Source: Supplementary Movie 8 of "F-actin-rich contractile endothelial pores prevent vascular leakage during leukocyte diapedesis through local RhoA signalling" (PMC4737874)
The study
The authors ask how human endothelial cells keep their barrier while white blood cells cross it, using a single-chain FRET biosensor (DORA RhoA) to follow RhoA activity in living cells.

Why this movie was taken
It is part of the testing of the biosensor. A human umbilical vein endothelial cell (HUVEC) expresses a mutant version (L59Q in the PKN domain) designed so that PKN cannot bind active RhoA. It serves as a control for image misalignment, motion artefacts and pH effects on the fluorescent proteins. Thrombin (1 U/ml) is added; the time of addition is not given. Left: Venus/Cer3 (YFP/CFP) ratio in false colour, scale 1.15 to 2.20, blue low and red high. Right: CFP (Cer3) emission alone, in grey, showing where the sensor is. Both emissions were recorded simultaneously by widefield microscopy, 40x objective, every 5 s for about 15 min; clock in min:s. No scale bar.

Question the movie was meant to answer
Does the ratio of the mutant sensor change after thrombin, and if so when and where in the cell?

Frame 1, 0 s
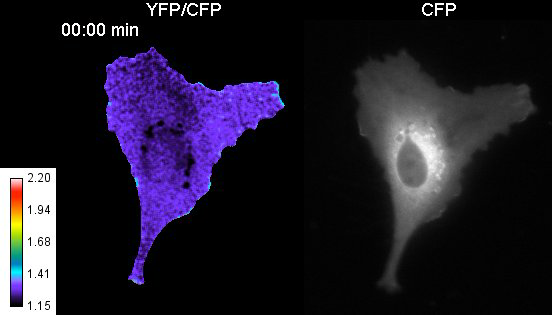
This is a single, isolated HUVEC, a cell type that in a monolayer seals the vessel wall. It carries a single-chain sensor joining RhoA, the RhoA-binding domain of PKN, Cer3 and Venus. In the intact sensor, GTP-loaded RhoA binds PKN, which raises FRET and hence the Venus/Cer3 ratio. Here L59Q should block that binding, so the ratio should not report activation. In endothelium, thrombin cleaves PAR1, which acts through G12/13 and Gq on RhoGEFs. RhoA-GTP then drives ROCK and myosin contraction. The cell's own RhoA pathway should still work, so the cell may contract while the mutant sensor stays silent; any ratio change would point to movement, misalignment or pH.

The cell now looks spread and adherent, with a broad lamella, a side arm and a narrow tail ending in a small foot. Its ratio is low and fairly even, roughly 1.2 to 1.35, with no region of raised FRET. Cer3 shows the sensor largely excluded from the nucleus and brightest around it, where the cell is thickest and vesicles are crowded. Dark ratio spots lie in this region, possibly acidic compartments that dim Venus more than Cer3. The thin higher-ratio rim probably reflects channel misalignment or weak signal at the thin edge, not local RhoA activity.

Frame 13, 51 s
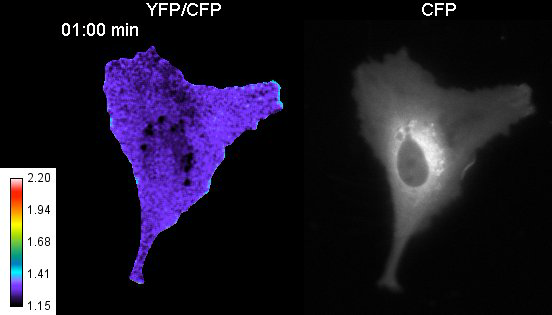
The cell is still remodelling its edge without changing its overall tension or its sensor ratio. By 1:00 on the movie clock, the margin between the side arm and the tail has thrown up a short, curved Cer3-bright fold. This is probably a membrane ruffle, where actin-driven protrusion lifts the lamella and stacks more sensor-filled cytoplasm in the light path. The extra brightness therefore more likely reports thickness than RhoA activation. The adjoining ratio stays low, as expected if local thickness affects Cer3 and Venus alike.

Elsewhere the lamella, side arm and tail foot keep their positions, so the cell shows no sustained thrombin-type contraction. Thrombin may not have been added yet, or the response has not begun, so the flat ratio serves as a baseline but does not yet test the mutation. The low-ratio spots beside the nucleus shift only slightly, consistent with persistent vesicles jostling in place.

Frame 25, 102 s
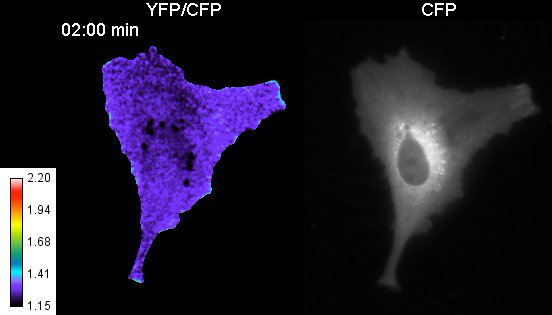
The cell completes a ruffle cycle at its margin, still without contracting as a whole or changing its sensor ratio. The Cer3-bright fold between side arm and tail lengthens until about 1:20, then shrinks and fades, and is gone by 2:00. A lifetime of about a minute fits a ruffle: actin lifts the membrane, then the sheet settles back or is resorbed as its filaments disassemble. The margin there is now slightly more indented, while a small lobe has formed nearer the tail and the side arm's tip shows short bright ridges, probably new folds. Protrusion and withdrawal are therefore local and roughly balanced, as expected of a resting, adherent cell.

Through this turnover the Venus/Cer3 ratio stays flat beside the fold, supporting thickness, not FRET, as the source of its brightness. The control thus tolerates modest edge movement, but with no contraction visible, it remains untested against thrombin-driven RhoA activation.

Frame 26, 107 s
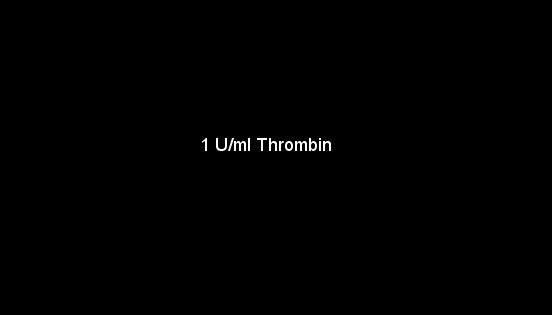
The cell now meets thrombin: a title card reading 1 U/ml replaces the image just after 2:00 on the movie clock, so it probably marks the addition. The cell itself is not visible here, so nothing can be said about its response. The card does settle a question left open earlier: the ruffling and flat ratio up to 2:00 were most likely the unstimulated baseline, not a delayed or failed response.

From here the mutation faces its real test. In other HUVEC work, thrombin activates RhoA within about a minute, and contraction builds over the following minutes as ROCK inhibits myosin phosphatase and Gq-driven calcium activates myosin light-chain kinase. If this cell's margins retract while the Venus/Cer3 ratio stays near 1.2 to 1.35, the L59Q sensor is silent despite a working pathway. If the cell does not contract, a flat ratio would say much less.

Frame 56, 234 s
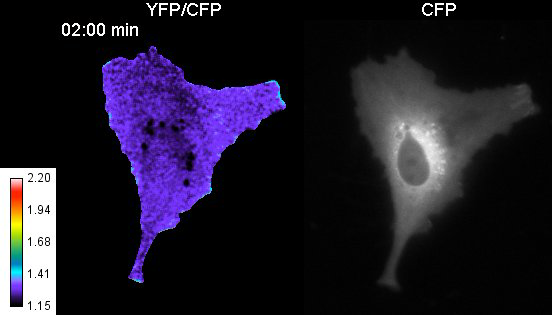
The cell is shown again as it was before thrombin: the clock still reads 2:00, and the picture repeats the last view before the card exactly. It therefore adds no time of exposure and no new evidence about either the cell or its sensor. What it gives is the reference state: a cell with its lamella, side arm and tail extended, in which protrusion and withdrawal of the margin have been nearly balanced for two minutes.

The mutant sensor's Venus/Cer3 ratio averages about 1.25 over the whole cell, and had stayed within about 0.5% of that during the baseline. The thin rims near 1.4 at the side arm's tip and tail foot, and the low-ratio perinuclear spots, were all there before thrombin, so none can count as a response. In other HUVEC, the intact RhoA sensor peaks about 40 s after thrombin, with a mean rise of about 32% (PMC4857094). The first minute of new images is therefore the decisive test of the mutation.

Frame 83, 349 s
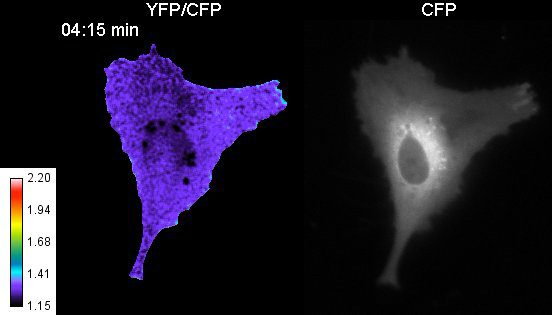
The cell's mutant sensor stays silent through the window when RhoA should be most active, while its margin grows quieter. In a companion movie, another HUVEC given the same thrombin dose but carrying the intact sensor raises its mean Venus/Cer3 ratio by about 20% within a minute, most strongly at the edge. Here the mean stays between 1.24 and 1.25 from 2:05 to 4:15, with no wave of raised FRET. The difference is what a block of PKN binding predicts.

The area gained and lost at the margin falls from about 3 to 4% of the cell's footprint per minute before thrombin to about 2%, and no new fold appears between the side arm and the tail. Thrombin reduces lamellipodia in HUVEC monolayers (PMC4320108), which would fit, although one cell's ruffling may subside by itself. The upper lamella's corner becomes serrated beside a short spike, and the side arm's tip splits into points. Slack drawn in between anchored points could mean rising myosin tension, but the footprint has not shrunk. The tail's foot creeps toward the cell body only at the slow pace it already had before thrombin. The movie therefore shows no clear onset of contraction, and the Cer3 around the nucleus gives no sign that the cell body is thickening.

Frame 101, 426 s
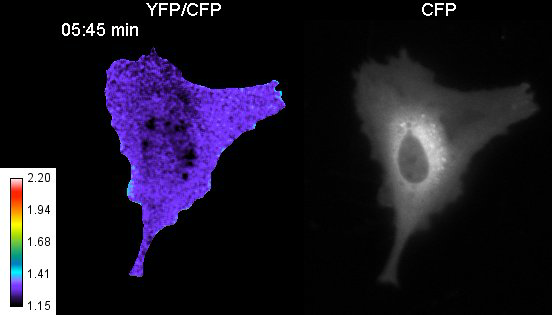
The cell extends a new protrusion rather than contracting, nearly four minutes after the probable thrombin addition. On the margin opposite the side arm, just above the tail, a small lobe starts to bulge at about 5:00 and widens steadily to 5:45. Cer3 in it is faint and even, so it is probably a thin, actin-driven lamellipodium, although a pressure-driven bleb cannot be excluded. Meanwhile the spike on the upper lamella shortens slightly and the side arm's tip becomes more notched, with its points still extended. The tail's foot continues its slow creep toward the cell body, no faster than before thrombin, so it is weak evidence for a thrombin-driven pull.

The lobe's Venus/Cer3 ratio is about 1.3 to 1.4, while the cell interior stays near 1.25. Since L59Q should prevent PKN binding, this probably reflects weak signal or slight misalignment in a thin, moving edge. It shows how large a false edge signal protrusion can create, and that it stays local.

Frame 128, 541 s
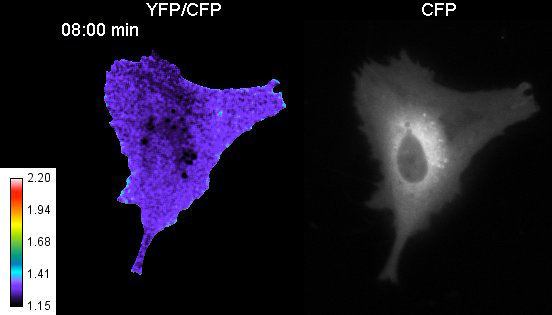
The cell turns its new lobe into a pointed, probably anchored protrusion, about six minutes after the likely thrombin addition, while its tail goes on shortening slowly. The lobe above the tail spreads until about 7:30, then stalls as a sharp corner with a concave margin above it. On the way, at about 6:45 to 7:05, a short Cer3-bright fold crosses its lower margin and is gone by 7:25, as a ruffle would be. A ruffling, pointed sheet lasting three minutes argues for a lamellipodium and against a bleb, which would usually round up and retract sooner. New adhesions probably hold the tip while cortical tension draws in the edge beside it. The upper lamella's serrated edge and the deeper notch in the side arm's tip suggest the same local pull between anchored points.

The tail's foot has moved toward the cell body and its end is becoming notched, while the nucleus shifts slowly away from the tail. Both movements were under way before thrombin, so they look more like slow rear retraction than a new contraction.

Mean Venus/Cer3 remains at 1.25, with higher values only in the lobe and along thin margins. The mutant sensor thus stays silent during protrusion, ruffling and slow retraction.

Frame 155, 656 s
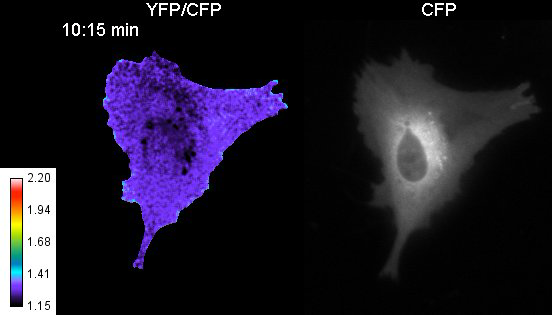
The cell draws back the body of its new lobe and the foot of its tail, about eight minutes after the probable thrombin addition. The lobe's point blunts from about 9:00 and is squared off by 10:15, but a thin strand remains at its former tip. The tip adhesion therefore probably held while the sheet behind it withdrew, as actin assembly slowed and cortical tension and retrograde flow took over. The tail shows the same pattern: the thick part of its foot recedes toward the cell body and its end frays into short strands, probably retraction fibres left at persisting adhesions. The side arm's tip becomes more finely forked, with its prongs still extended. Loss of area at the margin now exceeds gain, but only slightly, so this is slow retraction between attachments rather than collapse of the whole cell.

The mutant sensor's mean Venus/Cer3 ratio stays at 1.25, with values near 1.4 only flickering along thin margins. It therefore tolerates slow retraction as well as protrusion. Because the tail was already shortening before thrombin, this withdrawal cannot by itself show that the cell's RhoA was activated.

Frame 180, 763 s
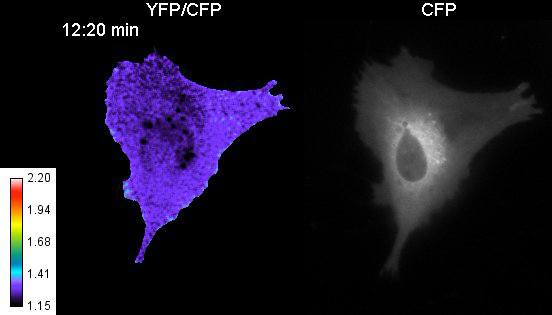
The cell continues its slow, partial retraction about ten minutes after the probable thrombin addition, with attachments persisting at its tips. In Cer3 the tail's foot is no longer a solid flare: its thick part has moved farther toward the cell body and several thin strands bridge to its former end. These are probably retraction fibres, membrane left between adhesions as the foot withdraws. The ratio view exaggerates the shortening because these strands are too dim to register. The lobe above the tail shrinks slightly without collapsing, and the notches beside the side arm's lower prong deepen while its tip advances a little, so tension and modest actin-driven extension may both act there. On the upper lamella's flank facing the side arm, a thin shoulder of dim Cer3 spreads outward, showing that protrusion goes on elsewhere.

The low-ratio perinuclear spots draw closer together on one side of the nucleus, as vesicles moving near the cell centre might. Their persistence makes random noise unlikely, and their low ratio is opposite to that expected from RhoA activation.

Mean Venus/Cer3 remains at 1.25, with higher values only in the thin lobe and along edges, so the mutant sensor shows no delayed response.

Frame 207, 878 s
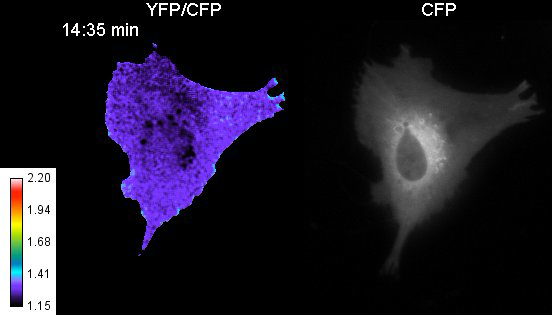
The cell holds most of its spread form to about 12.5 minutes after the probable thrombin addition, with fine remodelling at its extremities. The tail's foot is reduced to a fan of thin strands, and most of its further shortening in the ratio view comes from these becoming too dim; in Cer3 its end moves only slightly. The side arm's prongs stay in place in Cer3. The point on the upper lamella blunts into a short finger crossed by a Cer3-bright fold, probably membrane lifted or folded by actin, while the margin on either side of it forms sharper corners. The lobe above the tail widens slightly again, so protrusion there has not ended.

The perinuclear low-ratio spots, especially the cluster beside the nucleus, lie where Cer3 shows bright granules. Sensor in acidic lysosomes, where Venus dims more than Cer3, would fit, though autofluorescence in the Cer3 channel could look similar.

Mean Venus/Cer3 is 1.25, within half a per cent of its value before thrombin, with about 1.4 only at thin edges. The mutant sensor therefore shows no thrombin response up to this point.

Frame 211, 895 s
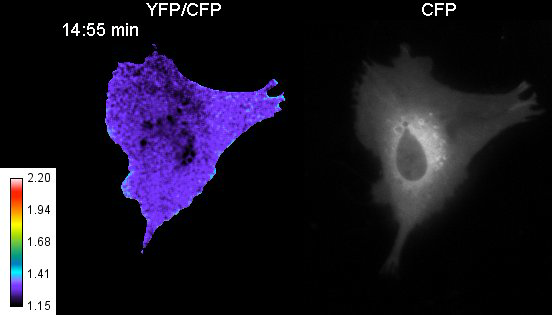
The cell makes no measurable change in shape or sensor state over these last 20 seconds, so about 13 minutes after the probable thrombin addition it is still spread, held by its side-arm prongs, upper finger and the strands of its tail foot. Its perinuclear low-ratio spots only jostle in place. Most match Cer3-bright granules beside the nucleus, and one overlies a ring-walled vesicle next to the nucleus's tapered end, while the ring at the very tip has an ordinary ratio. A vesicle alone therefore does not produce a low ratio; its contents must differ. Acidity remains a likely cause, though autofluorescence is still possible.

The nucleus holds far less Cer3 than the cytoplasm around it yet does not stand out in the ratio, so sensor amount alone does not create a false FRET signal. Mean Venus/Cer3 is 1.25, as before thrombin, with about 1.4 confined to thin edges and the small lobe. The mutant sensor therefore shows no sustained response to thrombin anywhere in this cell. In a companion movie, the intact sensor at the same dose rises by about 20% on average, and by about a third at the edge, within a minute, in a HUVEC that also contracts only modestly. That comparison supports blocked PKN binding as the reason for the silence, and shows that the lack of strong contraction here does not mean RhoA was inactive.

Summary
A lone HUVEC carries a RhoA sensor whose L59Q mutation should stop PKN binding active RhoA, so thrombin could act through PAR1 and the cell's own RhoA without raising FRET. Before thrombin (0:00 to 2:00), the cell was spread, its margin ruffled, and gain and loss of area were balanced. A card after 2:00 probably marks thrombin addition; the first image after it repeats the last one before. During the next two minutes edge turnover roughly halved. A thin lobe grew above the tail from about 5:00, ruffled, stalled near 7:30, blunted after 9:00 and persisted. The side arm narrowed by about 15% and its tip became deeply notched. The tail drew toward the cell body by about 0.4 nuclear lengths in 15 minutes and its foot frayed into strands, while the nucleus shifted away from it. The tail's outer end moved at a steady pace that had begun before thrombin, although the thick part of the foot withdrew faster later. The footprint fell by only about 3%, so the cell retracted slowly and partly, without collapsing.

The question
In this cell, the mutant sensor's ratio does not change with thrombin. Its whole-cell mean was 1.25 before, stayed between 1.24 and 1.255 throughout, and showed no wave at the edge. Values near 1.4 stay on thin edges and the small lobe; similar rims existed before thrombin, so misalignment or weak signal is likelier than RhoA activity. A rise of 1 to 2% near the nucleus developed slowly, included the nucleus itself, and accompanied fading of Cer3, so bleaching is the likelier cause.

The study's companion movie of the intact sensor gives the comparison: with the same dose its mean ratio rises by about 20%, and by about a third at the edge, within a minute, then mostly recovers by 5:00. Published HUVEC data agree: about 32% at 40 s, back to basal in 10 to 15 minutes (PMC4857094). That cell also contracted only modestly, so weak retraction here does not argue against RhoA activation. The flat ratio is thus best explained by blocked PKN binding, although RhoA activity was not measured in this same cell. The mutant also stayed silent during protrusion, ruffling and slow retraction, which makes it a useful control for motion; large, fast contraction was not tested.

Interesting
1. The side arm's notches deepen between persistent prongs, and the tail foot leaves thin strands. Myosin may be drawing membrane in between adhesions, leaving retraction fibres; filopodial growth could contribute. The shape change is clear, but its link to thrombin is doubtful because the tail was already shortening. Image paxillin and F-actin, with vehicle, PAR1-antagonist and ROCK-inhibitor controls.

2. A lobe forms about three minutes after probable thrombin addition and lasts to the end. This is unexpected, because in HUVEC thrombin lowers Rac1 activity for the first 10 minutes (PMC4254100) and reduces lamellipodia (PMC4320108). Both were measured in monolayers; a lone cell may differ, or one patch of edge may escape. I am confident it is a protrusion, but not of its cause. Compare protrusion rates in several cells with and without thrombin, using a Rac sensor and Arp2/3 inhibition.

3. Perinuclear low-ratio spots persist throughout, coincide with Cer3-bright granules and gather beside the nucleus. They may be acidic lysosomes holding sensor, since acid dims Venus more than Cer3, or autofluorescent bodies. Their persistence and overlap are clear; their identity is a moderate guess. Test with LysoTracker, bafilomycin and sensor-free cells.

